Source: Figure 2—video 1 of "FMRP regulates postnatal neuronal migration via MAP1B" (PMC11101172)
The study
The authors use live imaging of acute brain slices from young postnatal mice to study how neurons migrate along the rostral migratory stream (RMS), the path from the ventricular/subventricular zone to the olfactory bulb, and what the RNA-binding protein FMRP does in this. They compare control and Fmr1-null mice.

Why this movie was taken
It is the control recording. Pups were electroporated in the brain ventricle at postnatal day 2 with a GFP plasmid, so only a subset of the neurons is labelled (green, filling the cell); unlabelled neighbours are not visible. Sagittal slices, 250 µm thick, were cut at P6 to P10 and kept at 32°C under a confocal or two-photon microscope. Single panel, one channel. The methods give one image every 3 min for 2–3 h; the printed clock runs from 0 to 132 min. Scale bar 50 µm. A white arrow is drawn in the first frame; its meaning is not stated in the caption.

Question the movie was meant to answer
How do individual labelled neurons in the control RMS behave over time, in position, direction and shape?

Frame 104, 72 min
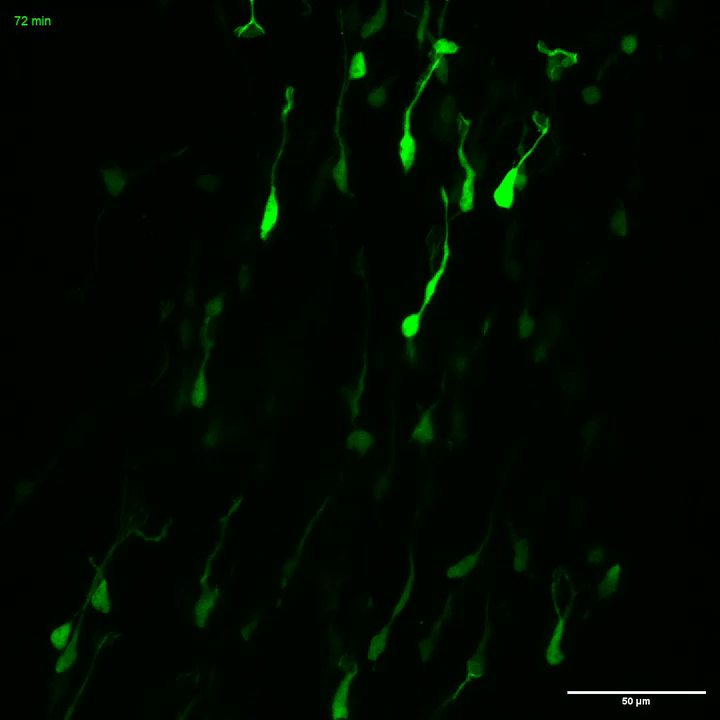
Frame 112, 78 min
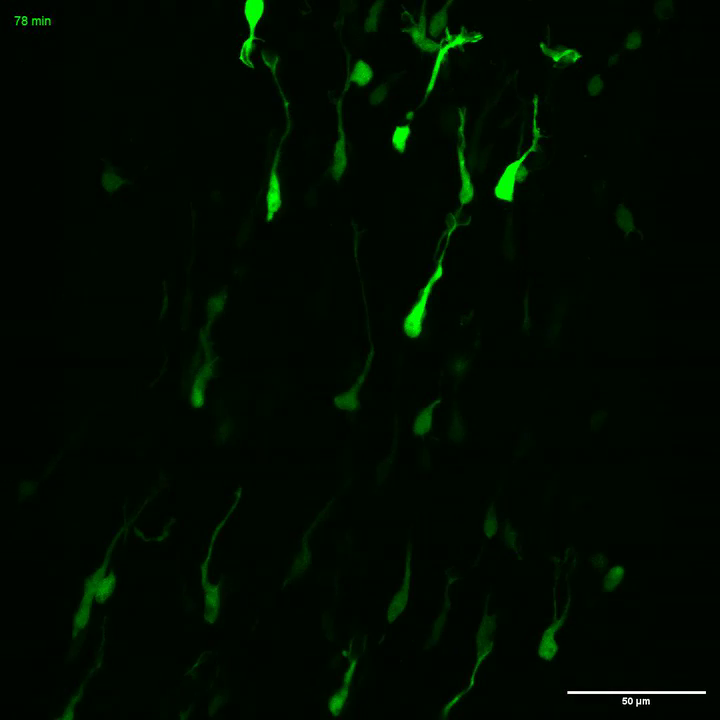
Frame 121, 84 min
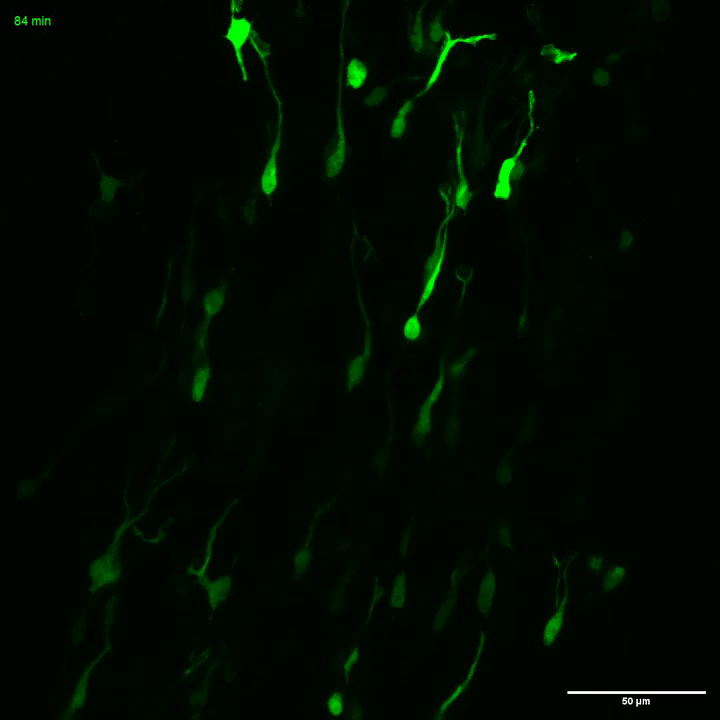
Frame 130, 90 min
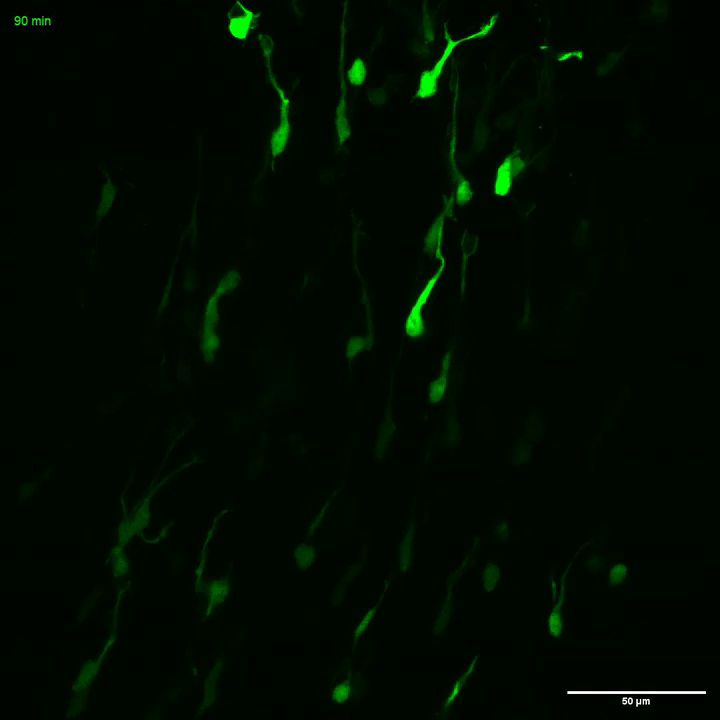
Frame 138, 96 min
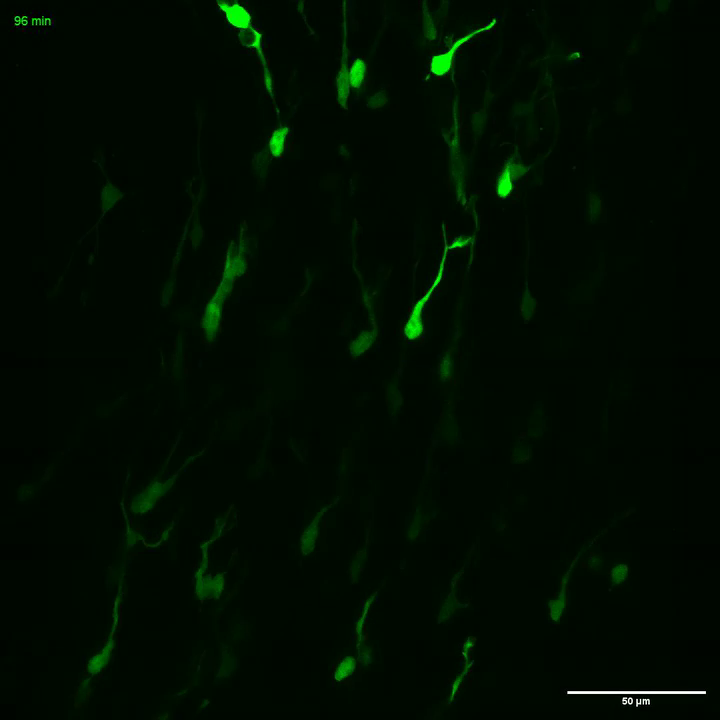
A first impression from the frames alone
A rim-bright, dark-centred growth cone keeps its cup shape while advancing about 25 µm, as if capping an unlabelled neighbour. Seen: from about 81 to 93 min the cone advances at each time point and retains a bright rim around a dark centre several micrometres wide. Similar cups appear on the gliding neuron at 45-48 min and on the follower at 45 and 129-132 min. Where the neighbour is labelled, at 18-30 min and 45 min, the cone does lie against its rear. Known: only a subset of neurons is labelled. Inference: the dark centre may be the negative image of an unlabelled neuron's rear, so the cup could be a moving chain contact and a readout of hidden partners. A thin lamella with a bright edge would look similar.

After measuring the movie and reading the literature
Migrating neurons' tips briefly form hollow cups
In slices of newborn mouse brain, the growing tips of migrating neurons briefly open into hollow, bright-rimmed cups, and one cup kept its shape for 9 minutes while moving forward, but whether the hollow holds an unlabelled neighbouring neuron could not be tested.

The central question, whether a hidden neuron sits in the cup, cannot be answered from this file: unlabelled cells are invisible and no depth data are given. The best stand-in test is a cup whose neighbour ahead happens to be labelled. Of three such cases, one touches and partly clasps the neighbour. In the other two the neighbour lies outside the mouth across a dark gap.

The cup itself is real. A neuron migrating along the rostral migratory stream is led by a growth cone, and here one growth cone opens into a hollow cup, with a bright rim and dim centre. It is clear in four of four images from 81 to 90 min. The rims stay 4.8-5.5 µm apart, and the centre is 0.27-0.52 of the rim above background. It advances about 19 µm; the reader's 25 µm needs an oblique fragment at 78 min to be the same tip. It splays at 93 min and the process runs on as a thin tip. The movie has only 45 distinct images, but the cup is unsaturated and moves unlike its neighbours.

Cups on other neurons are there too, but they are less regular. Only 1 of 7 further profiles in this movie and 2 of 7 in two others are as wide as a typical soma. All three other movies show hollow or webbed sheets, one only weakly, and in one movie they form and collapse within a few images and also arise beside or behind the cell body. Those movies are Fmr1-null or a rescue, so repeat within control tissue is untested.

The clasping case deserves care. At 30 min the growth cone brightens both sides of a labelled rear, marginally so at 33 min, and mostly one side at 36 min. The bright patch shifts about 16 µm as that neuron advances, with a pause between 30 and 33 min. The two-edge test misfired at 1 of 10 positions on the same soma earlier, and where neighbours crossed the line. A brightness model fits a projected hollow shell but cannot exclude a flat sheet with a thick edge.

I favour a thin, restless lamella resting against some neighbour; a specific moving cap on the partner's rear is possible but unlikely on this evidence. The source paper plots migration of nuclei and centrosomes, not growth-cone shape, in every figure for this experiment. Growth cones extended along neighbouring neuroblasts are known from electron microscopy (PMC13163217). What remains new is the live cup in one cell and a partial clasp in one of three pairs.

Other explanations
1. Free lamella or ruffle with a thick edge, not shaped by a cell: about 30%. For: short life elsewhere, varied widths, non-tip sites, empty mouths with the labelled neuron outside (2 of 3). Against: steady width of the main cup over 9 min. The brightness model cannot separate it: a projected hollow shell gives centre/rim 0.33-0.64, the data 0.27-0.52, and a thick-edged sheet can give any value.
2. Specific moving cap on the REAR of the next neuron: about 12% (a subset of the best explanation). For: 1 of 3 labelled pairs. In that pair both edges exceed 1.2x the middle at 2 of 5 positions at 30 min and 1 of 5 (marginal, 1.30/1.20) at 33 min; at 36 min mostly one side. Against: the same soma gave a false two-sided reading at 1 of 10 positions at 15-18 min (f26, f30), when the cone was only at its lower end, so the test is weak. Clean solo somata gave 0 of 15 positions; in two others, 3 of 6 positions exceeded the limit because neighbours crossed the line.
3. Cup round extracellular space or glia, vessel or debris: about 8%. EM shows non-adherent gaps between RMS neurons (PMC11178813); no glial label here.
4. Phagocytic or macropinocytic cup: about 1-2%. The main cup opens out and does not close.
5. Artefact (saturation, compression, duplicate frames, drift): under 1%; unsaturated, seen in independent images, moves differently from neighbours, repeats elsewhere.

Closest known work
Nearest: PMC13163217 (opened, passages), serial EM: like chain-forming neuroblasts in mice, minipig neuroblasts extend the growth cone along neighbouring cells. Same: growth cone applied to a neighbour. Differs: fixed tissue; no hollow cup in the passages read.
PMC10924819 (opened, passages): growth cones with lamellipodia that extend and collapse with the migration cycle. Same: changing lamella at the leading tip. Differs: no hollow cup in the passages read.
PMC11178813 (opened, passages): 3D EM of adhesive and non-adherent areas between RMS neurons. Differs: no growth-cone shape in the passages read.
PMC12140228 (abstract only): model of collective migration.
What is left as new: a live view of a hollow cup holding its width for 4 images while advancing, in 1 cell, and partial clasping of a labelled rear in 1 of 3 pairs. Searches cover titles and abstracts of open papers only, so absence is weak evidence.

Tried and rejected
Ring detector: 222-515 candidates per movie, mostly gaps between touching cells, so no cup frequency is given. Shell model: cannot tell shell from thick-edged sheet. Separation of leader and follower by brightness: overlap, so co-advance is approximate. Two-edge test: false positives with neighbours and 1 of 10 in the same soma before the clasp. The earlier claim that cups in general are soma-wide is withdrawn: 3 of 14 profiles outside the main cup support it.

